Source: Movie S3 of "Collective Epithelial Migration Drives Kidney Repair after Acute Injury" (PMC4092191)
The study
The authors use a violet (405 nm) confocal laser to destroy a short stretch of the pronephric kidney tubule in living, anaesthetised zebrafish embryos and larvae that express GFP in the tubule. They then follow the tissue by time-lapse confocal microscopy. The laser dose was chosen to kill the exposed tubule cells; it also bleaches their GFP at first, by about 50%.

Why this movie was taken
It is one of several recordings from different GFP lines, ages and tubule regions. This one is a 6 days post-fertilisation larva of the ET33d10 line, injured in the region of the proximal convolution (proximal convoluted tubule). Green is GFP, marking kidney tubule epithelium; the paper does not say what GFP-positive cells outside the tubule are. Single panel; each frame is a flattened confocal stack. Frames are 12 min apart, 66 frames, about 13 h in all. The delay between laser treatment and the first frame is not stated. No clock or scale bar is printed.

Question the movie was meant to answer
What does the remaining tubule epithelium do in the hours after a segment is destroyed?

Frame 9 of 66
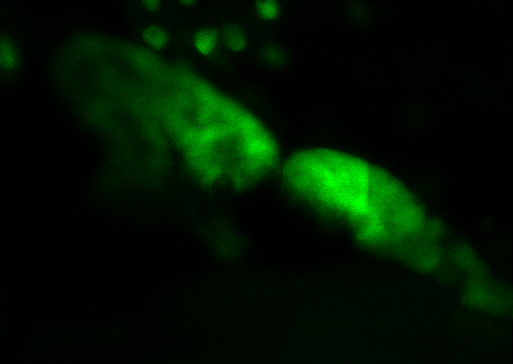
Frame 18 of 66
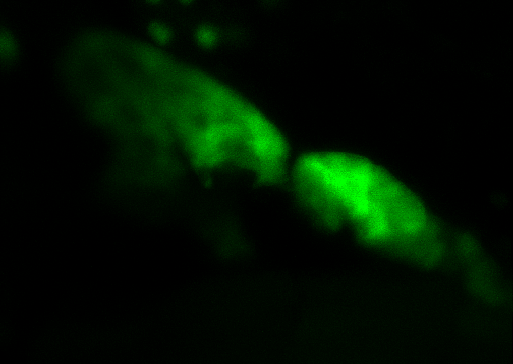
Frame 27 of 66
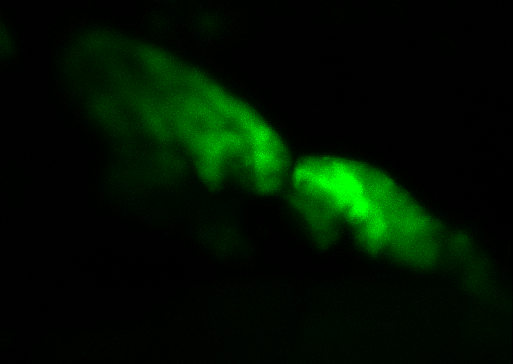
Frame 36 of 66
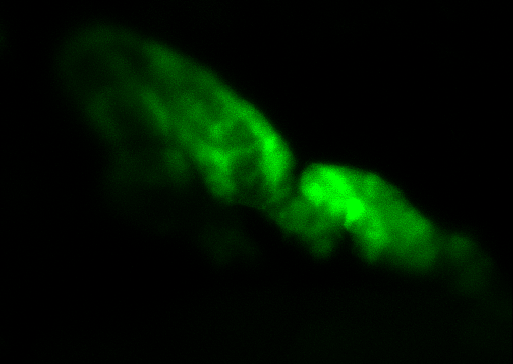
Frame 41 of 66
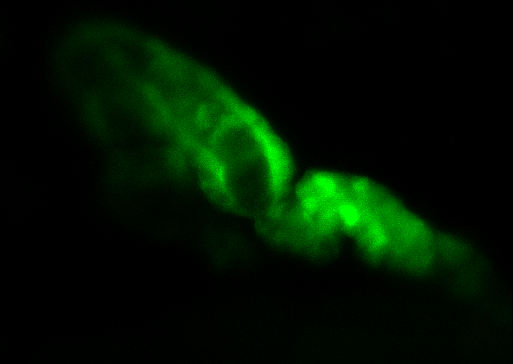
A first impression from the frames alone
The proximal end appears to open and close twice. In frame 4 the proximal end is a rounded profile with a dim centre. Its underside becomes ragged and opens into an arch (about frames 8-27), fills in and rounds off (34-43), becomes ragged and partly open again (47-53), then gains a smooth closed rim (62-66). The notes describe each step but not the repeat. Fluid-filled epithelial cavities in other systems can swell, leak and reseal in cycles, so one guess is that continuing filtration repeatedly breaks a weak new seal. The first opening could instead be delayed cell death, and only two openings occur, so periodicity cannot be claimed.

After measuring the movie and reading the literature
Cut kidney tubule opens once, not twice
In one fish larva whose kidney tubule was cut by laser, the upstream stump lost its dim end once and then closed around a hollow that kept enlarging; the later "second opening" looks like a thin ragged edge moving forward, although a very small leak could not be ruled out.

Closure in three dimensions, cell death and fluid pressure are untested here: there is no dye, death stain or z-slice. Everything below is one larva.

The first reader saw the stump open, close, open and close, and guessed that filtered fluid repeatedly breaks a weak seal. The first opening and closing are real. A second opening of any width is not supported.

In frame 1 the stump fades into the bleached segment with no rim. A faint rim appears in frames 4-8, then breaks into fragments. The front retreats in all six columns measured, leaving an arch by frame 14. This fits late loss of laser-damaged edge cells: the paper places death at 1-3 h, and one of four other movies, S4, clearly loses a dim edge cell. Retraction of living cells is not excluded. Against this reading, the dim centre was faintly enclosed in frames 5-10.

The edge then advances and encloses a hollow from about frame 39. I measured how bright a barrier must be crossed to leave it. In the arch stage only one of 26 frames exceeds 3 grey levels, a false pocket of 5.7. In frames 47-53, the supposed second opening, seven of seven read at least 8.1. Artificial channels 6-10 pixels wide drop the reading to 1.8-3.7, so such an opening would have shown; 2-pixel or half-depth channels would not.

A leak should deflate the hollow. Its area grows from about 2,470 pixels at frame 45 to 5,220 at frame 60 at the middle threshold, and its upper widths rise or hold. Three results go the other way: a 13% fall at the strictest threshold in frames 51-56, a one-frame dip at 52, and a dimming floor. Meanwhile the ragged corner moves forward about 20 pixels as a thin protrusion beside the arriving distal flap. That resembles a migrating edge; cause is inferred. The late smooth rim may partly be focus.

No double opening appears in four other movies. In the two where the test could run, the hollow stayed enclosed in 24 of 24 sampled frames.

The paper already reports delayed edge death, collective migration and upstream dilatation. Figure 2B shows this larva every two hours without comment on the arch; Figures S2-S4 do not bear on reopening. Fill-and-leak cycles are known in the zebrafish endolymphatic sac and Hydra spheroids, but with clear deflation.

What remains is modest: one stump recedes before it encloses an enlarging hollow. A small hidden leak has about a 10% chance.

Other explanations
A. Repeated pressure-driven break and reseal (about 4%). For: a faint outline before the first opening; the hollow enlarges later. Against: no rim in frame 1; no lasting drop in size at the second event; edge moves forward; a channel 6 px or wider would have been detected.
B. One real but small leak in frames 47-55 (about 10%). For: thin, dimming floor; dip at frame 52; 13% fall at the strictest threshold; test blind to 2-px or half-depth channels. Against: barrier relative to the hollow rises (0.24 to about 0.43); three of four widths do not fall by more than 3 px.
C. Focus change or tissue turning as the main cause (about 8%). For: flattened stacks, drift, late fall in sharpness with the rim jump at 61-65. Against: crisp fragments and protrusions; overall sharpness steady in frames 4-58.
D. First step is retraction of living cells: a variant of the main reading, not excluded (about 25% within it).

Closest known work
Nearest: PMC4092191 (source, opened). Same: delayed death of exposed cells, collective migration, dilatation upstream. Left as new: only the description that this one stump first recedes, then encloses an enlarging hollow; no new mechanism.
PMC6008045 (opened at passages): zebrafish endolymphatic sac slowly inflates and quickly deflates with a dye-proven break in the barrier, mean period 1.6 h. Here there is no lasting deflation and no dye.
PMC11925399 (opened at passages): Hydra spheroids rupture and reseal with fluid loss, most holes within about 10 min. A break that short could fall between 12-min frames here.
PMC9322613 (opened at passages): laser-cut zebrafish pronephros closes by directed migration in about 4-6 h; passages read report no reopening.
PMC9455417 and PMC6131511: abstracts seen only; same repair model.

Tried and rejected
Periodicity: rejected, at most one real opening in one larva. A first hollow-area measure merged with the outside and was discarded; redone, then checked with fixed thresholds, clip heights and widths. One script stopped on a failed edge fit at frames 64-66; those edge values were extrapolated and are not relied on. Fixed-brightness front positions are not used in the right-hand columns after about frame 44, where they enter the hollow. Corrected from my first version: the barrier range over three smoothings is about 6.5-15.4, not 8-15, and enclosure in frames 5-10 is now reported. Searches for reopening of a repaired tubule found none. No micrometre values: the movie has no scale.

